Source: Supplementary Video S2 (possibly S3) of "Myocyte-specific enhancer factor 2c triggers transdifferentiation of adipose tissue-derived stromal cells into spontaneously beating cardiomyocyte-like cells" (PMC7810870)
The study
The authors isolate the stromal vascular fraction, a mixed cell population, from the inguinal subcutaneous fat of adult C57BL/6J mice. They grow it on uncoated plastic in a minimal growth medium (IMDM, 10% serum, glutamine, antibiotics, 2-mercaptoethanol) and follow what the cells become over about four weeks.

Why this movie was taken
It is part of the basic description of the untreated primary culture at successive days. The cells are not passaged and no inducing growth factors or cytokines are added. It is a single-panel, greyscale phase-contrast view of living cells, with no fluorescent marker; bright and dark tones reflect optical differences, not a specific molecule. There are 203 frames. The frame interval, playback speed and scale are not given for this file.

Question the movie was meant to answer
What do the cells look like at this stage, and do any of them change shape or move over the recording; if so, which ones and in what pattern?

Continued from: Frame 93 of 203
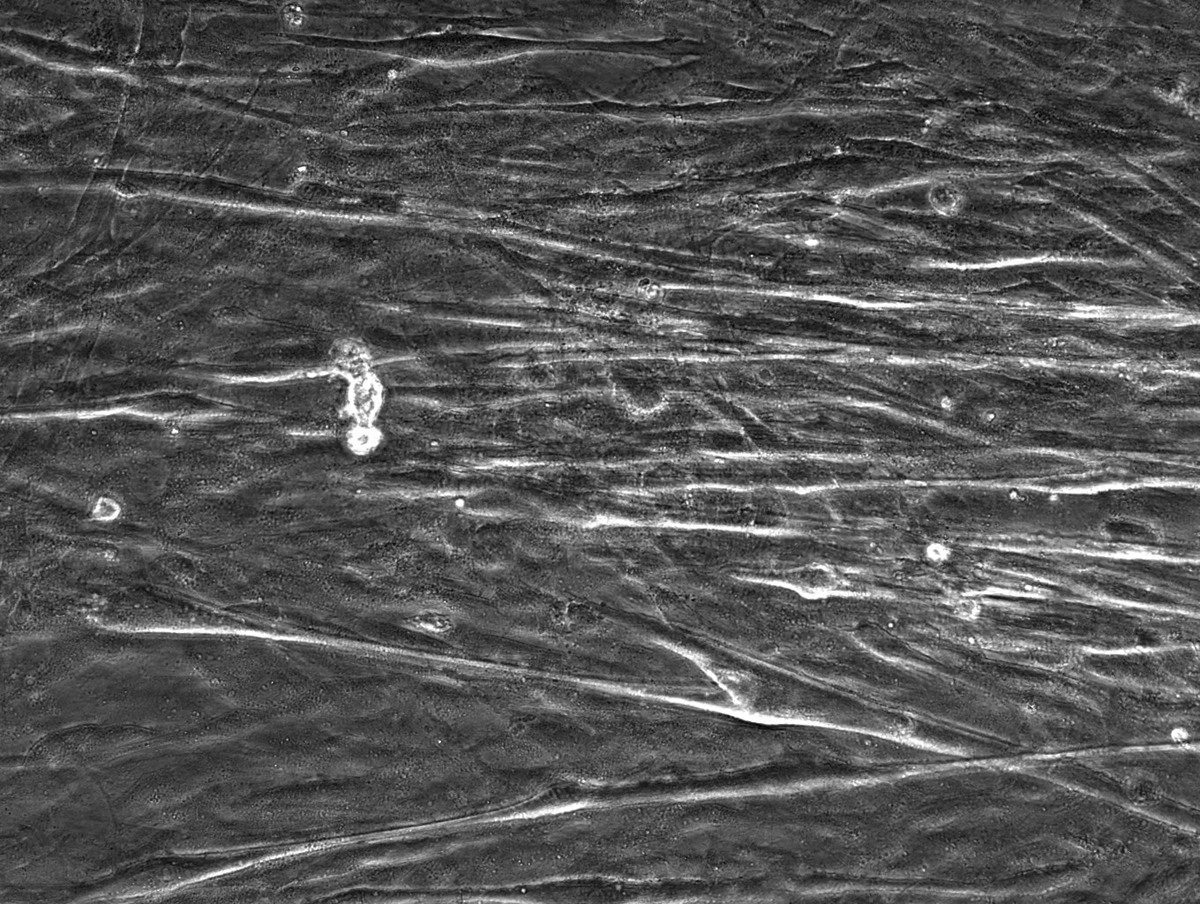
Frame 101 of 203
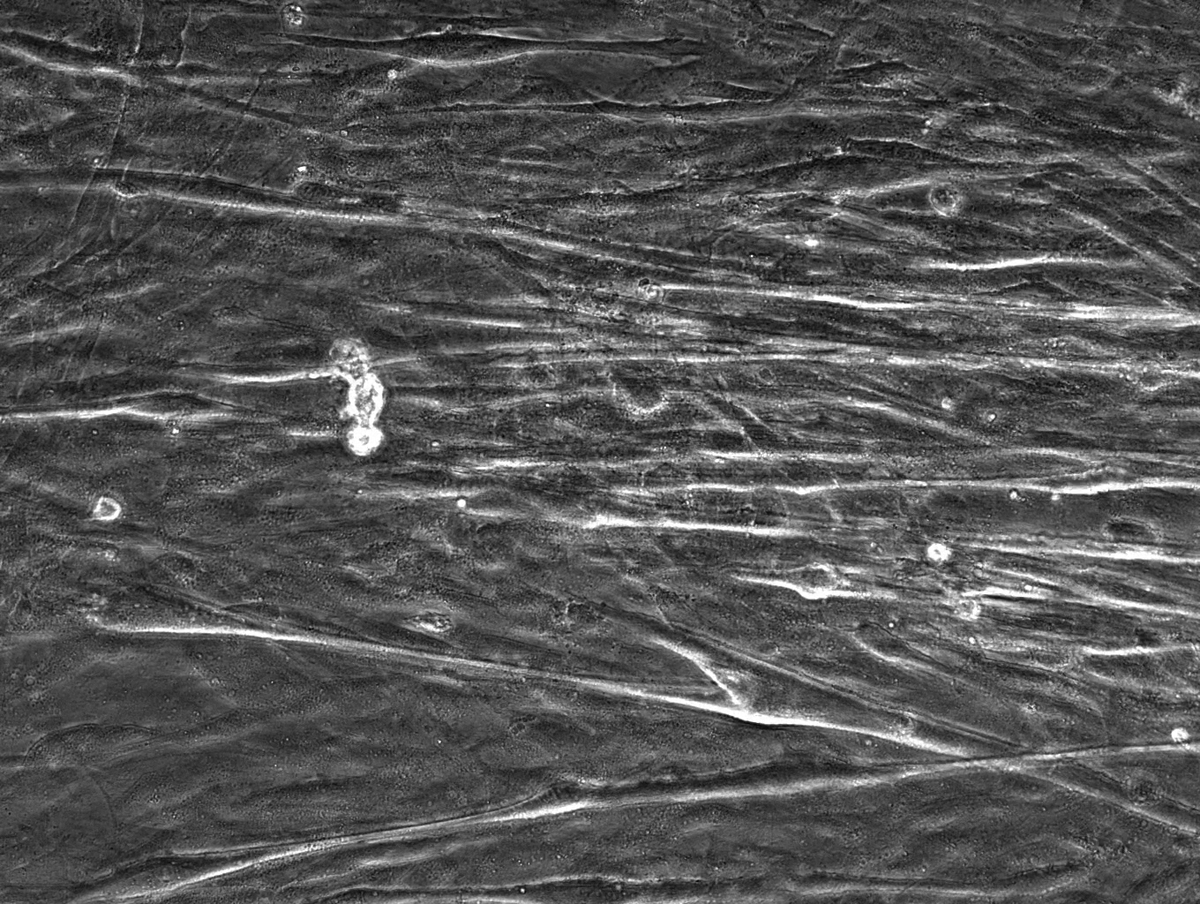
The folding cell beats twice. It twitches at frame 95, shortening and releasing within a frame or so on each side, then shortens again at 101, with the familiar fold lifted and the refractile bodies along its line drawn toward it. The oblique cells, silent since about frame 90, lengthen until 94 and snap short at 95. They then beat again, though with less movement per beat. The forked cells jerk inward at 95 and 99, the slanting cells at 98, and the cells around the bright rounded cell at about 95, 97 and 101.

A twitch this brief can fall between sampled moments, so a fold seen early and late should not be read as one sustained contraction. Fast onset and release in a cell that does not move away fit muscle-like activation better than stromal traction. The near-simultaneous start of several groups at 95 is not repeated at 98 to 101, so it gives no firm evidence that one group drives the others.

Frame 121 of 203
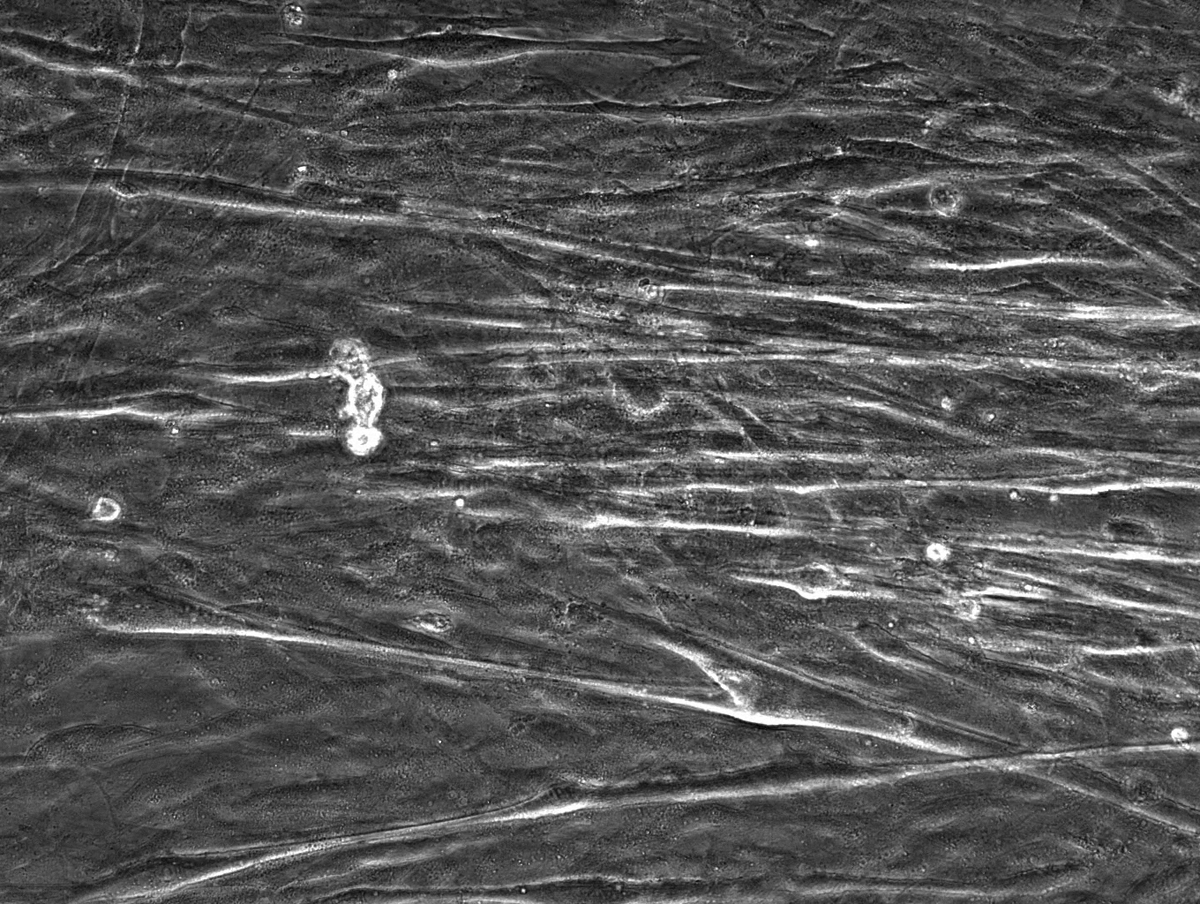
Every group beats several times here, and the interval contains the largest single jerk yet. The forked cells miss a beat, slide apart until frame 106, and then snap together at 107 by about a third of the process's own width, with the arm beyond the crossing moving the opposite way. They then stay partly shortened through about 117 before smaller beats resume. The folding cell releases the shortening of 101 to 102, shortens at about 108 and 115, with a very weak movement near 112, and is relaxed at 121. The slanting cells shorten near 104, 111, 116 and 121, faster than their earlier 7 to 9 frame spacing, and the oblique cells and those around the bright rounded cell also keep beating.

Large recoil after a missed beat fits a contraction that starts from a longer resting length, so the same shortening moves the tissue farther. The sustained shortening afterwards suggests beats that come before relaxation is complete and partly fuse. Both are ordinary behaviour for contractile cells working against an elastic layer.

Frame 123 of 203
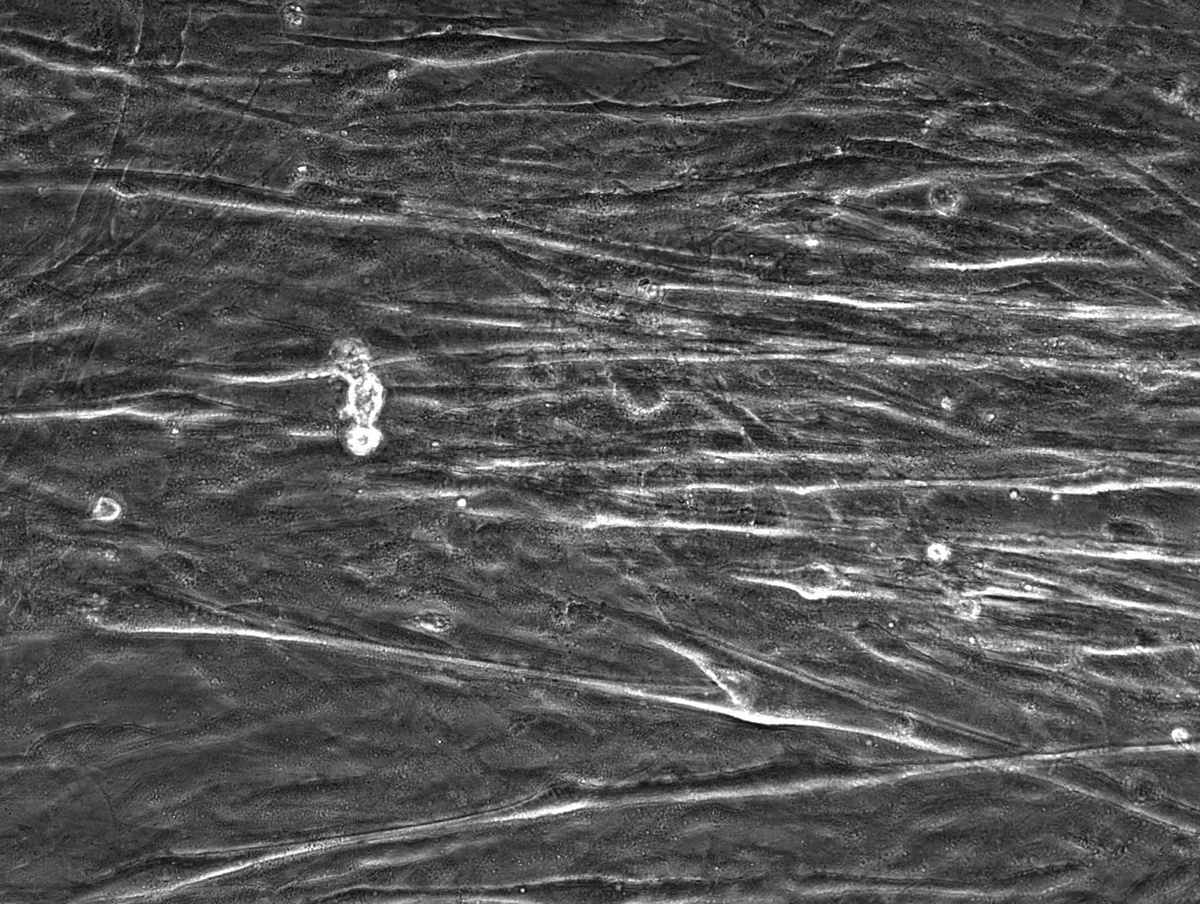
The folding cell shortens again, over two frame steps: its edge is relaxed at frame 121, partly raised at 122 and fully folded at 123, and the refractile bodies along its line move toward the fold. The cells around the bright rounded cell shorten with it at 122. At the same time the forked cells, the oblique cells and the slanting cells beside the folding cell are all lengthening after beats that peaked at 120 to 121.

Neighbours that lengthen while this cell shortens cannot be following its pull, so each has its own activation. The folding cell last beat strongly at about 115, so this is a pause of about 8 frames, within its usual range. Its rapid shortening fits a calcium-triggered twitch of actomyosin, though calcium is not visible.

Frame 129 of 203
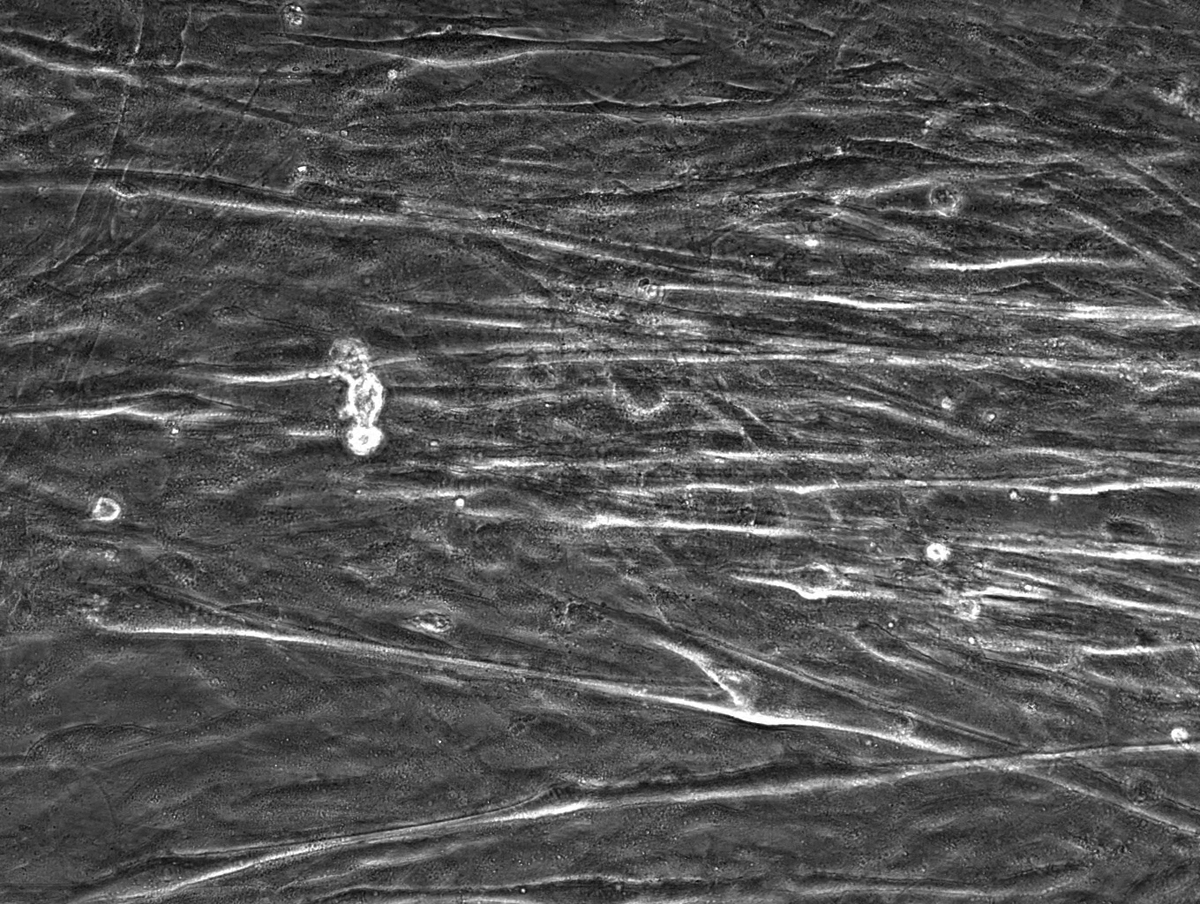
The folding cell releases its twitch almost at once, largely by frame 124 and fully by 125, and then rests through 129. Its neighbours are not resting. The forked cells and the oblique cells contract together near 125 and again near 128, the process leading to the rounded chain follows the oblique cells, and the cells around the bright rounded cell shorten near 127. The slanting cells beside the folding cell finish lengthening and begin a new contraction at 129.

Shortening and release each take one to two frame steps in the folding cell, which marks it as a brief twitch. The forked and oblique cells lie on opposite sides of it and briefly beat in step while it stays slack, so no wave of contraction can be passing through it mechanically. Similar rates, near 4 frames in both groups, could produce such a match for a while without any link.

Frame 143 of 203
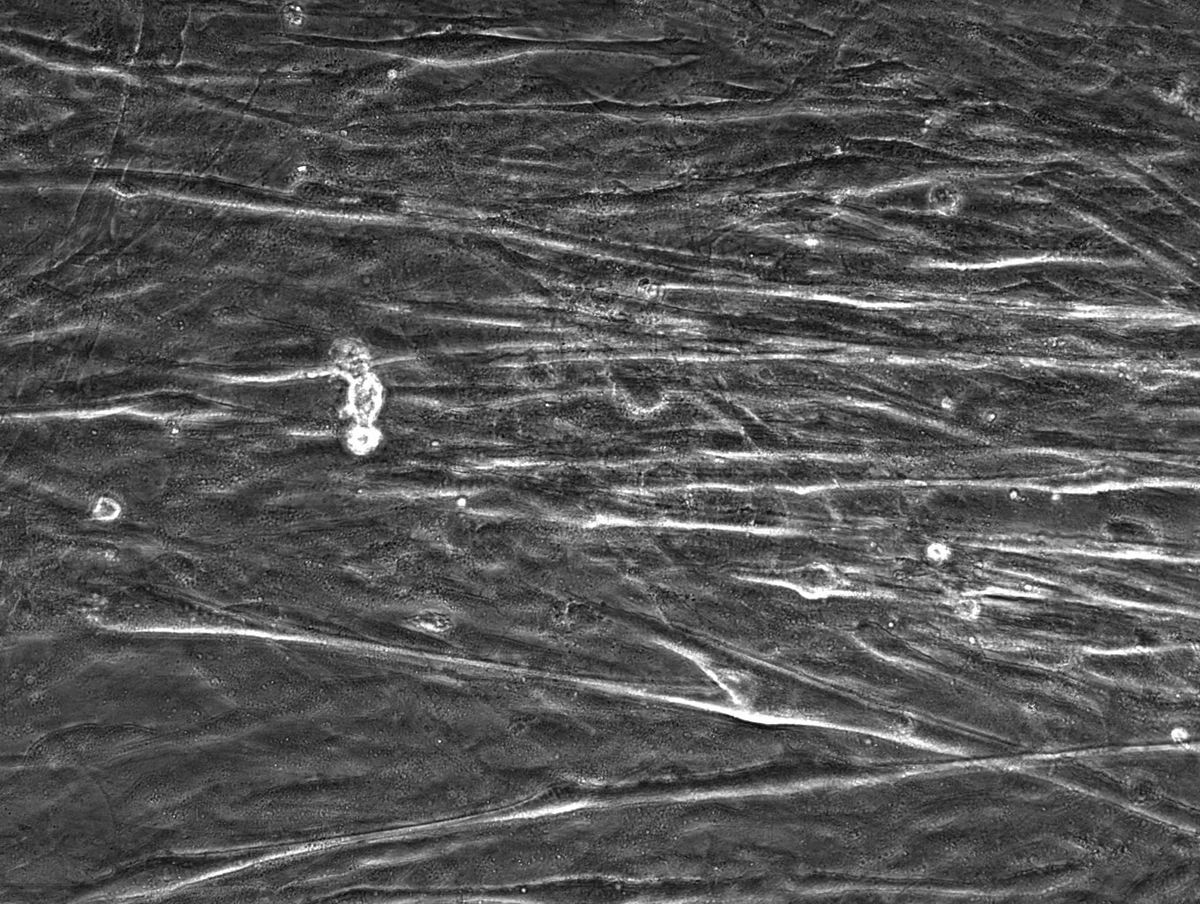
The folding cell beats three times, near frames 132, 136 and 143, and is strongly shortened at the end, with the refractile bodies along its line drawn toward the fold. The cells around the bright rounded cell beat close to the same frames and once more between, at 139. The slanting cells beside the folding cell shorten near 131 and 139, the oblique cells near 132, 135, 138 and 142, and the forked cells near 132, 136 and 141, lengthening deeply at 139 when a beat comes late.

The folding cell seems to follow most of the faster beats around the bright rounded cell and to skip the others. That would fit excitation passed from one to the other with occasional block, as happens between weakly coupled excitable cells, or a slower cell adjusting its own rhythm to its neighbour. The beats are too closely spaced to exclude chance here, and pulling through shared matrix could move one group when the other contracts.

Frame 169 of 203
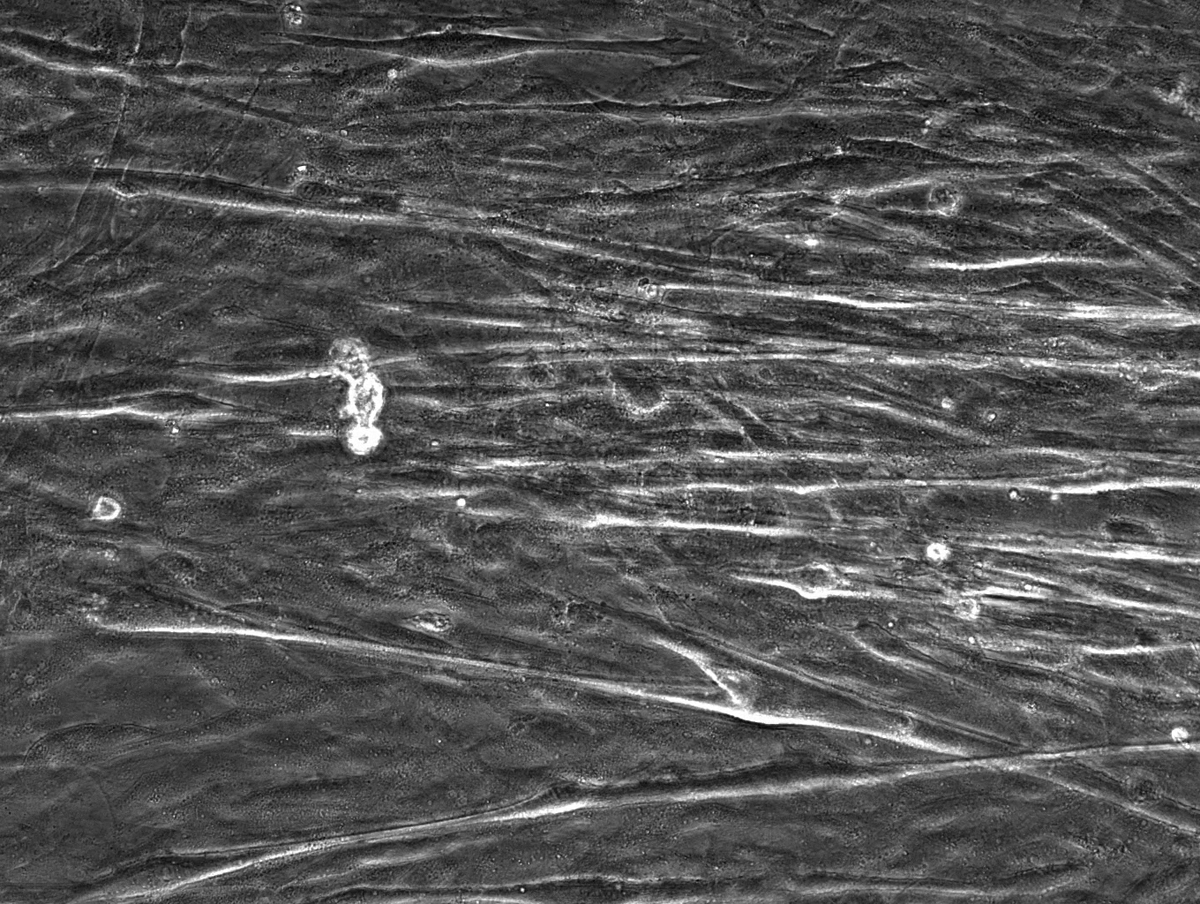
The slanting cells beside the folding cell stop beating. They shorten near frames 147 and 153, relax by about 157, and then stay at rest, slightly longer than between their earlier beats, while every other group goes on. The folding cell releases by 145 and beats six more times, near 148, 151, 154, 158, 165 and 168, faster than before; at 169 it is still letting go of the last one. The oblique cells miss beats at 143 to 146, lengthen, and snap back at about 147. The forked cells, and those around the bright rounded cell, continue about every 3 to 5 frames.

The arrest is local and follows beats of ordinary strength, so it looks like failure of activation and not gradual weakening; a pacemaker that stopped or an impulse that no longer reaches these cells would both fit. Greater length at rest suggests that repeated beating had kept some tension in them, which has now drained away. Detachment is less likely, because the cells stay in place and do not retract.

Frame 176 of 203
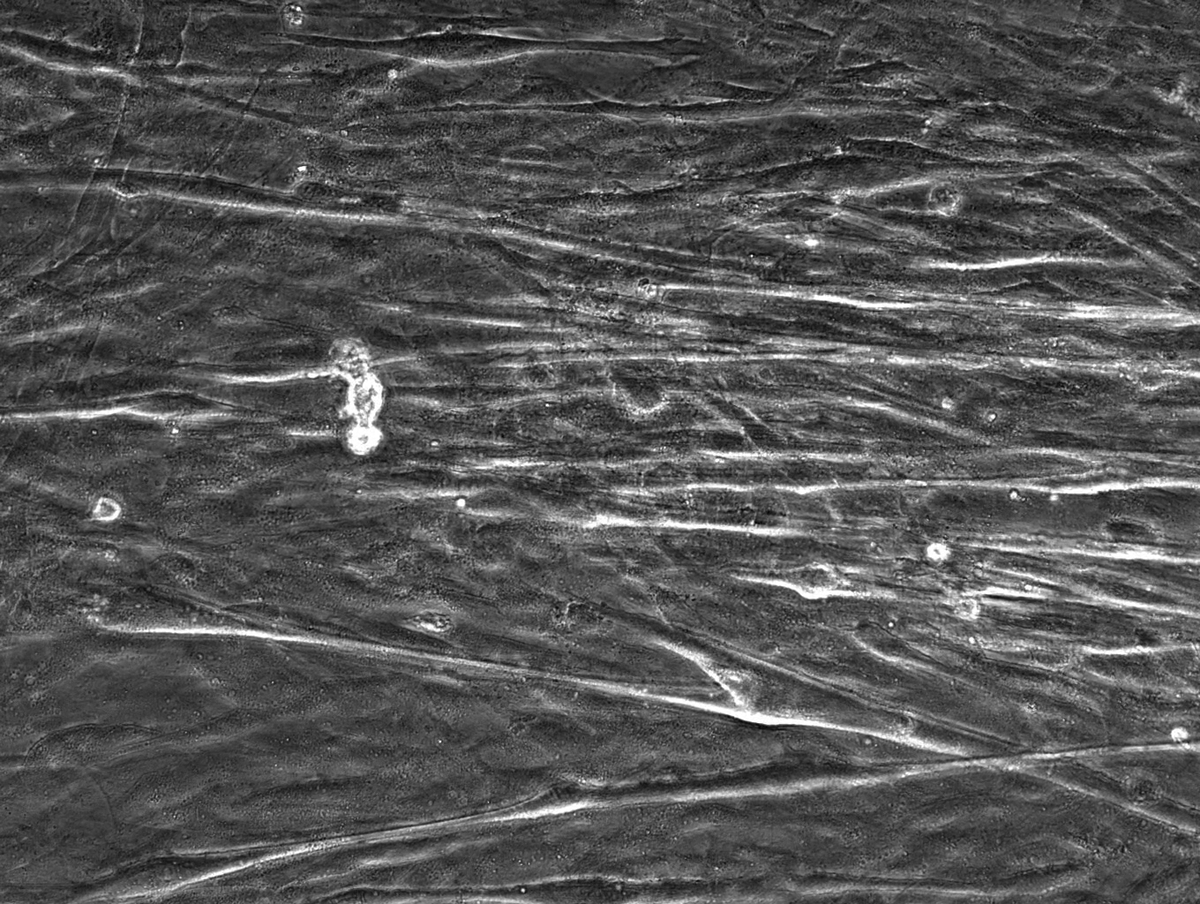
The slanting cells remain silent and extended, while the groups around them keep beating. The folding cell is relaxed at the start and end of the interval but shortens once in between, at 174 to 175, so its apparent rest is only the gap between beats. The forked cells jerk inward near 171 and 176, the oblique cells contract near 174, and the cells around the bright rounded cell near 171 and 174.

The silence of one group, with its neighbours active on both sides, means that neither their pull nor any signal they send is enough to restart it. It also argues that the culture as a whole is healthy, since cooling or loss of medium calcium would be expected to slow all the groups.

